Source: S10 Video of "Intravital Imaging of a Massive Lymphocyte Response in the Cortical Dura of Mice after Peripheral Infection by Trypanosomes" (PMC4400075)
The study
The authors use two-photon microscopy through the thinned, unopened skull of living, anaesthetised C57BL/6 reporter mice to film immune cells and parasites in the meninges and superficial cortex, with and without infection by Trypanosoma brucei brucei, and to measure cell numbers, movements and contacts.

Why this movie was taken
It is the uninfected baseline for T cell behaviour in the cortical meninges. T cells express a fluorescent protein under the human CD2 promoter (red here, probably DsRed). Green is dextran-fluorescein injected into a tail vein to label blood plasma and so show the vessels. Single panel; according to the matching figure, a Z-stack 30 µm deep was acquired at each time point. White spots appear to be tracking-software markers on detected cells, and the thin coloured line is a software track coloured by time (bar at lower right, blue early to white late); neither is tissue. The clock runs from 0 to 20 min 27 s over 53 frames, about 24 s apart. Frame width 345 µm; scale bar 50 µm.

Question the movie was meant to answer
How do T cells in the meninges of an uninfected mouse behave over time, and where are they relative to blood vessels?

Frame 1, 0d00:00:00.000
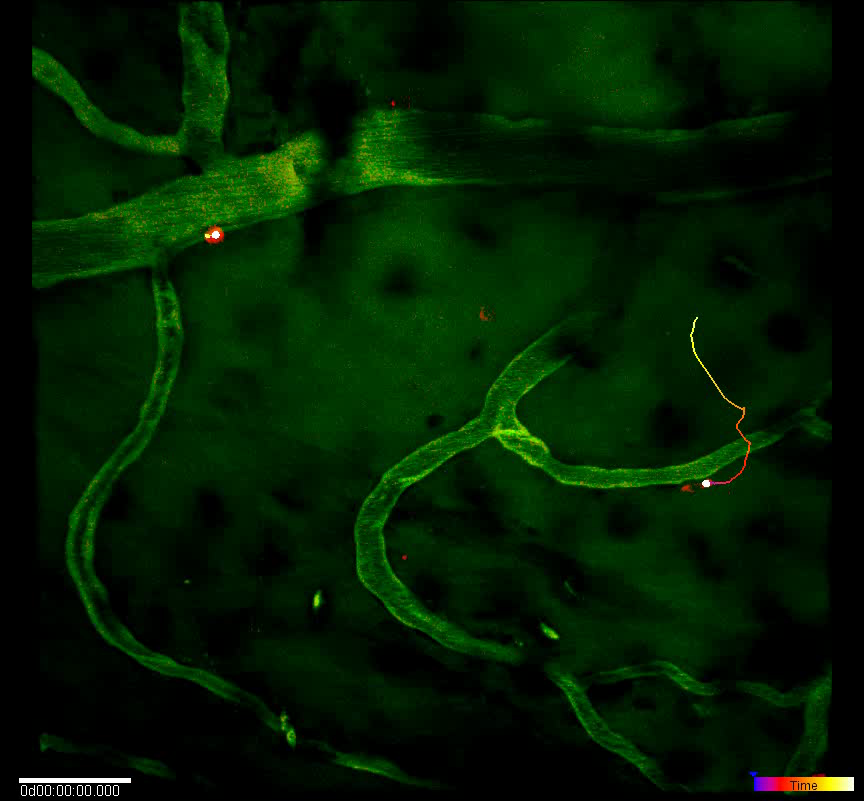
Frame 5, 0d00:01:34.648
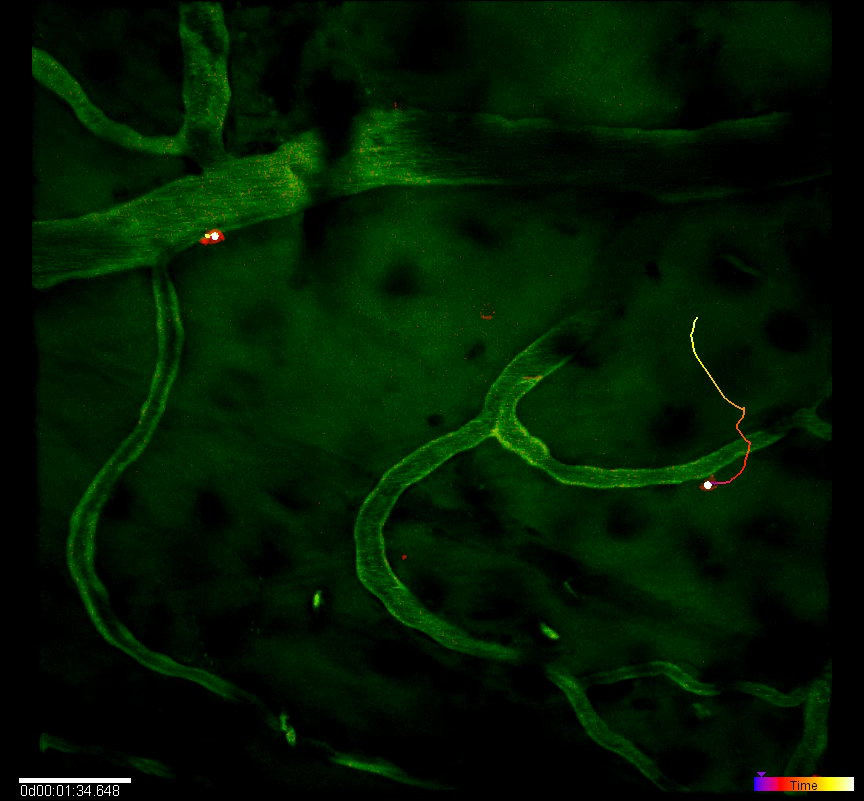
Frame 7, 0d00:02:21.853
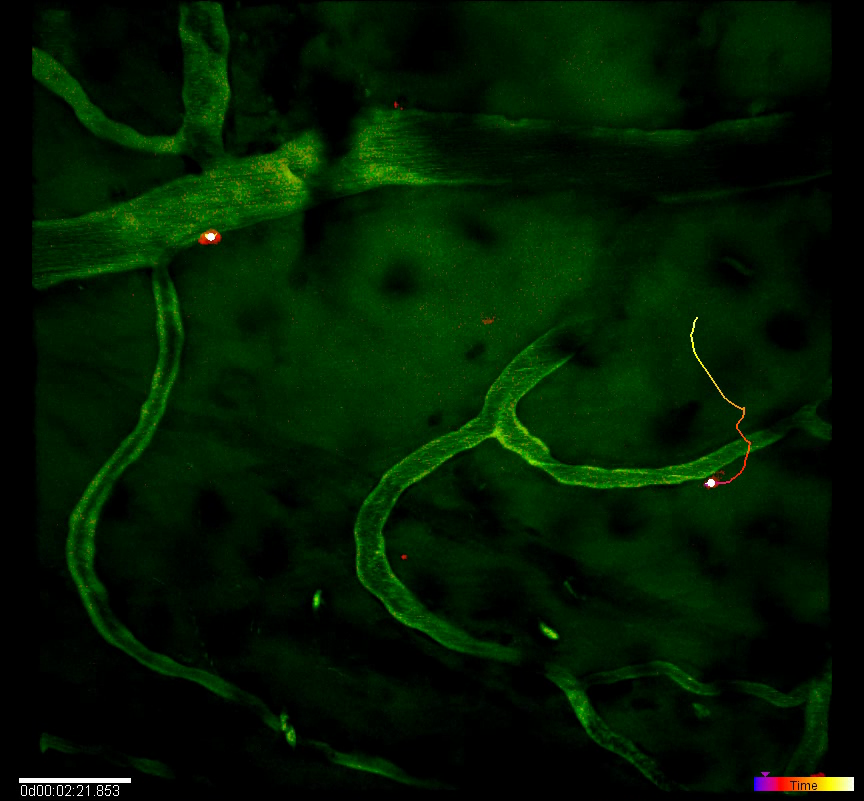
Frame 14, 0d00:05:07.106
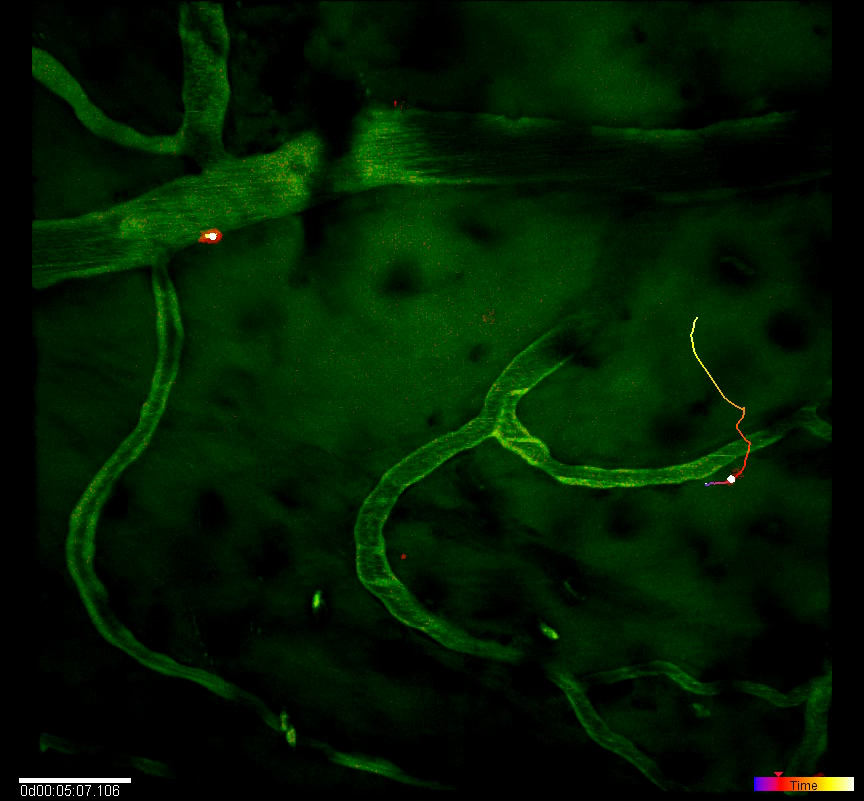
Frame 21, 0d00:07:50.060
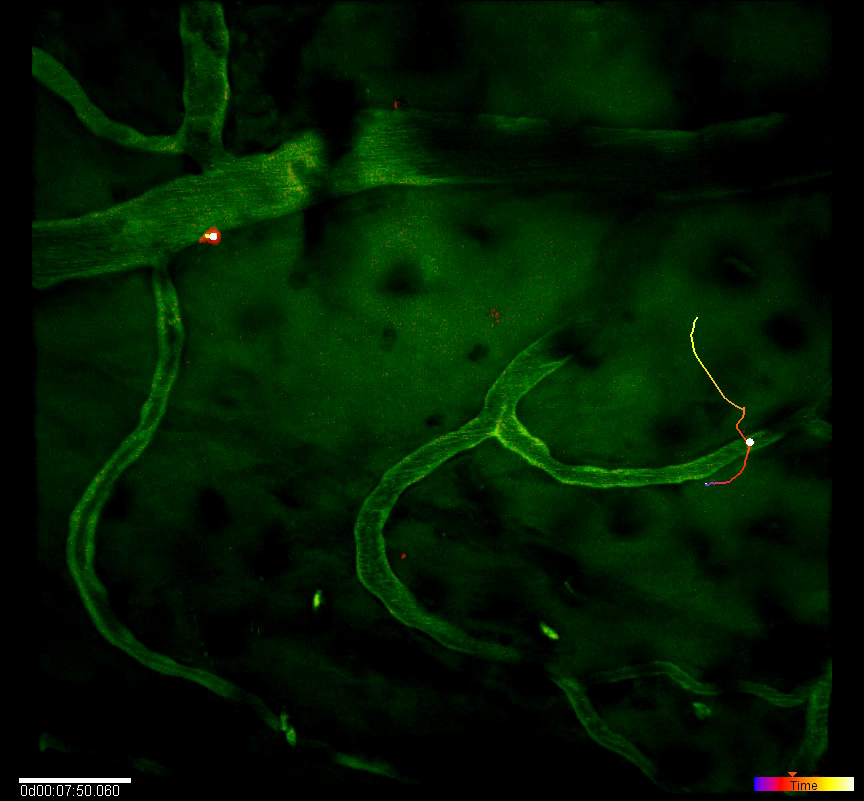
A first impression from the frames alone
A wall-resident T cell keeps extending lobes both ways along a vessel, with longer and broader lobes in the second half, yet never leaves. Seen: the cell rounds up and sends out lobes repeatedly. Early lobes are small and brief. Later ones toward the side branch are held for minutes (about frames 32-36 and 41-47), then withdrawn, and the centre ends within about 2 µm of its start. Inference: the cell can polarise but is held in place, by adhesion to endothelium, by a perivascular antigen-presenting cell, or by arrest before crossing the wall. Lobes growing over time could mean rising activation, dye or laser effects, or a better focal position after depth drift. The neighbouring T cell roams, so two behaviours coexist in one uninfected field.

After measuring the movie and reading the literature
A stationary T cell reaches out and retracts
In one uninfected mouse, one T cell beside a large vessel at the brain surface pushed out a lobe to the same side four times in 20 minutes, shifted by up to about 6 micrometres and each time pulled back, ending about a micrometre from where it started.

The tests that would explain this behaviour could not be run: there are no single planes, no labelled endothelium or antigen-presenting cells, no adhesion block and no second usable stationary cell. What follows concerns one cell in one mouse, with four lobe episodes.

T cells in the uninfected dura are sparse, and the authors describe most in this movie as almost stationary. The one beside the large trunk is not inert. It alternates between a round form and an elongated form with a lobe towards the side branch. In 4 of 4 episodes the lobe goes to the same side and is withdrawn, with peak reach of 4.0, 3.6, 7.1 and 6.2 µm against a jitter of about 0.45 µm. The cell ends 0.7 µm from its start.

The first reader's account needs trimming. Reach on the opposite side passes 1 µm in only 4 of 53 frames and never exceeds 1.8 µm. The cell also moves bodily, up to 5.6 µm, before returning. Three episodes point roughly along the wall; the last spreads over the projected vessel. Whether it lies above, below or inside the lumen cannot be told from a 30 µm projection.

Does activity build up? Two larger episodes follow two smaller ones, and reach does not rise reliably with time (p 0.35). Depth or focus does seem to change. One brightness test was weakly associated with reach (p 0.04, uncorrected), but regions beside the cell showed no association. Slow depth change cannot alone make four reversals, though it could alter the apparent size of the late lobes. Projected area also rises with reach, up to 1.4 times the round mean. Spreading of one cell fits, but a briefly overlapping second cell is not excluded.

The best explanation, at about 70%, is ordinary amoeboid probing by a T cell that stays at a vessel wall. Adhesion, antigen-presenting contact and arrest before crossing are untested, and activation is not supported.

The paper reports the immobility and draws the compact track; Figs 1, 5, 8 and 9 do not show lobes of a stationary T cell in an uninfected mouse. No other supplied movie shows uninfected T cells. The nearest paper opened, PMC4643016, reports arrested or confined T cells around meningeal vessels in malaria. What remains new is a small description: one cell with almost no net displacement that still changes shape actively.

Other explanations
Focus or depth change as the sole cause (about 8%). For: depth or focus does seem to change (green patches brighten 62 to 88 and 41 to 86, trunk dims 88 to 54); larger lobes and larger area fall in the second half; reach vs trunk/background ratio gave rho -0.37, p 0.04 uncorrected (detrended p 0.06); detrended red brightness gave p 0.058. Against: a repeat with trunk and background next to the cell found nothing (ratio p 0.35, detrended 0.89; trunk p 0.56); patches p 0.12 and 0.31; 4 of 4 lobes reverse, and the cell is round while the patches are still bright. Depth change may still alter the apparent size of late lobes.
Second T cell overlapping, mainly frames 40-47 (about 9%). For: area rise and ragged outline. Against: maximum area is 1.4 times the round mean, and no separate cell is seen arriving or leaving.
Intravascular arrest or wall crossing (about 10%). For: the late lobe overlies the lumen in projection. Against: authors class it extravascular; no clear green shadow (65-75 with lobe, 56-78 without), inconclusive in a 30 µm projection; no completed passage.
Laser or dye response (about 3%): untested.

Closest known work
Nearest: PMC4643016 (opened in passages): hCD2-DsRed T cells with arrested or confined movement around meningeal vessels in cerebral malaria, many stably bound to CX3CR1+ cells. Same: reporter, site, low net movement. Different: infected; no lobe measurement in passages read. What is left as new is small: lobe reach over time for one such cell without infection.
PMC5131904 (opened in passages): CD8 T cells arrested or slowly crawling on luminal and outer brain vessel surfaces in malaria, displaced by anti-LFA-1/VLA-4. Different: infected, antigen-specific, mostly luminal.
PMC6365440 (opened in passages): T cells arrested in islet vessels, leading-edge distance from vessel plotted over time, some not completing extravasation. Different: inflamed pancreas, intravascular start.
PMC4099935 (opened in passages): skin review; amoeboid T cell shape typical in tissues, dynamic dendritic shape in epidermis. Against a bleb reading, it says migrating tissue T cells do not typically make substantial lamellipodia or blebs.
PMC5595162 (opened in passages): meningeal imaging protocol with the same reporter; no pseudopod account in passages read.

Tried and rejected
XY drift and threshold choice do not explain the lobes. A steady time trend, and dependence on the deep patches or local trunk brightness, failed circular-shift tests; one of several brightness tests reached p 0.04 uncorrected and did not hold with local regions. My first report said area was near-constant; a check contradicts that, and I have withdrawn it. No convincing periodicity. Green shadow under the lobe was inconclusive. Caveats: marker and track hide the cell centre and the mask was filled across them; centroid speed 2.0 µm/min includes shape change and jitter, and even the marker's 1.3 µm/min is above the paper's <1 µm/min stationary cut-off, so 'almost stationary' is the authors' term, supported here by displacement and not by speed.

